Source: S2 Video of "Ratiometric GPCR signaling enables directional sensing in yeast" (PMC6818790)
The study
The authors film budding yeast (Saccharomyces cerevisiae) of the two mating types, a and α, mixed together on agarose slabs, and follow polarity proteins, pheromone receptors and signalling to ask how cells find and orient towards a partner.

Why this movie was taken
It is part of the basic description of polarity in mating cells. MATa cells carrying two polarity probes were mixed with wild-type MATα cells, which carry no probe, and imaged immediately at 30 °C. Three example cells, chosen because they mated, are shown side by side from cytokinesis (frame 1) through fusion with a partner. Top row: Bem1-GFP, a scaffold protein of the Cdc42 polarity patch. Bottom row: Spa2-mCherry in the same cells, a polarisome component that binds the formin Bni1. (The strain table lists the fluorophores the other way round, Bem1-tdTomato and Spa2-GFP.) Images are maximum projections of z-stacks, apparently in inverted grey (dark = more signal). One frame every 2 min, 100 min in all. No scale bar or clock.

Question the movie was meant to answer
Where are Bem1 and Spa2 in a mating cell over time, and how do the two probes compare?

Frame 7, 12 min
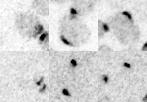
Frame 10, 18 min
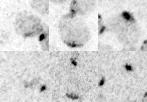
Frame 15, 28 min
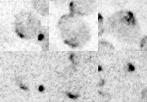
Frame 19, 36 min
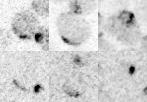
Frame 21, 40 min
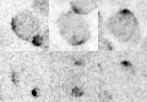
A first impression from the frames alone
The first polarity site already lies near the final one, despite about 50 min of wandering in between. Seen: the third cell's first Bem1/Spa2 patch (8-12 min) forms near the top of the cell, close to where the stable cap and projection sit from 72 min, although the site moves along the shoulder in between. The second cell's first strong patch (12-22 min) is at or near the pole opposite the neck. It keeps to that pole through all later reshaping and finally grows there. The first cell fits less well: its early weak arcs are on the lower flank, then the site goes to the far flank and returns part of the way. Inference: wandering may be a local search around an early, already biased estimate of partner direction, not an unbiased sampling of the whole cortex. Alternatives are chance, an internal landmark set relative to the neck, or selection of cells that mated.

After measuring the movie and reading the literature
Early yeast polarity site only sometimes predicts final site
In only one of three filmed mating yeast cells did the first polarity cluster lie within about 10 degrees of the final growth site; in the other two the earliest clusters lay about 60 to 110 degrees away, and the paper itself already measured, in 246 cells, that first clusters are biased towards the partner and often need correction.

A mating yeast cell gathers its polarity proteins into a cluster within minutes of birth, lets the cluster wander, then fixes it facing a partner. The first reader proposed that the first site already lies near the final one, so that wandering is a local search around an early estimate.

What this movie cannot test comes first: partners are unlabelled, every cell was chosen because it mated, and there are no mutants. Two tests that could be run gave little support. The first-to-final angles of the three cells (about 75, 107 and 8 degrees) are not distinguishable from chance (p=0.20). Wandering is not measurably more confined than a free walk in two of three cells.

What is seen: one of three cells fits. Cell 3's first cluster is within about 10 degrees of its final site; it moves over a 47 degree range and comes back. Its confinement is weakly supported (uncorrected p=0.03-0.09). Cell 2 fits only if counting starts at 12 min, with a patch 50 degrees off that closes in by 16 min. Before that, both probes form clusters beside the neck 105-110 degrees away, which the first reader passed over. They could be leftovers of division. Cell 1 starts 60-80 degrees off, overshoots by about 50 degrees and returns, with possible rotation of the cell. In movie S1, one of three traced cells kept to its partner's side, though its neck lies there too; two hopped across the cell. In all, two of six cells fit.

The underlying biology is in the source paper. Figure 4A-C shows, in 246 cells, that first clusters are biased towards partners and not significantly towards the neck. Figure 6E-F adds the control the reader wanted in another form: when ratiometric sensing is impaired, partner bias weakens and first clusters shift towards the neck. The Discussion says about half the cells start more than 30 degrees off and are corrected, and that even well-placed cells have an indecisive phase. Figure 1F-G, the same two-probe experiment, plots clustering strength but not angle. Later papers stress erratic relocation from often wrong first sites.

So early bias is supported by the paper's data rather than by this movie; the local-search idea is untested as a mechanism and is not general among the cells counted. What remains is a modest question: do cells with a good first estimate wander less far? That needs angle traces of many cells with labelled partners.

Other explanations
Likelihoods are separate, as these can act together.
1. Chance plus post hoc choice of the 'first strong' frame, enough for this movie alone: about 0.5. For: p=0.20 by the strict rule. Against: the paper's large-sample bias.
2. Local search confined around the first estimate as a general rule: about 0.1. For: cell 3 only, uncorrected p=0.03-0.09. Against: cells 1 and 2, and S1 z2 and z5.
3. Neck landmark or leftover division signal: about 0.2 as a contributor. For: earliest signals in cells 1 and 2 are beside the neck, and a neck shift appears when ratiometric sensing is impaired (Fig 6F). Against: no significant neck bias in wild type (Fig 4C). If these early signals are only leftovers, cell 2's first offset drops to 50 deg.
4. Selection of mated cells: present by design (caption); it fixes the final site to face a partner but does not force the first site to match.
5. Rotation or drift: cell 1's sibling patch moves about 60 deg in image angle, so cell 1 may have rotated or the sibling repolarised; cell 2's neck moves only 10-20 deg. Cell 1's angles are therefore less certain.

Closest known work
PMC6818790 (source, opened): the same biology, initial clusters biased to the partner, then indecisive relocation and commitment. Differs: compares first site with partner, not with the same cell's final site.
PMC10569529 (opened, passages): initial sites are often not directed at the partner and clusters appear, disappear and relocate erratically; modelled as an effect of receptor-Far1 feedback. Agrees with cells 1 and 2.
PMC9027094 (opened, passages): indecisive search, then commitment.
PMC6070293 (abstract only): fission yeast patch exploring the cortex before stabilising.
A default-site paper was searched for by title and not found. The microfluidic study with random first sites is known to me here only through the source's citation 36.
Left as new: only per-cell numbers for first-to-final angle and wander range in 3 cells, too few for a claim.

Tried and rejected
Counting cell 2's 12 min patch as its first: rejected, as earlier clusters beside the neck are clear in both probes. Confinement as a general rule: rejected, no significance in cells 1 and 2; the earlier spread test was negative too. My first report compared cell 3's plateau with a 60 min free walk (about 60 deg); the matched-lag free-walk median is only 34-46 deg, so that contrast was overstated. S4: no polarity probe. S1 position (365,202): no fusion of a traceable pair; (235,172) and (103,182): crop cut off or no usable first site, judged by eye. Spliced or repeated frames: none, all frame differences 12-15 grey levels. Clipping of dark pixels affects peak height more than angle (inference).

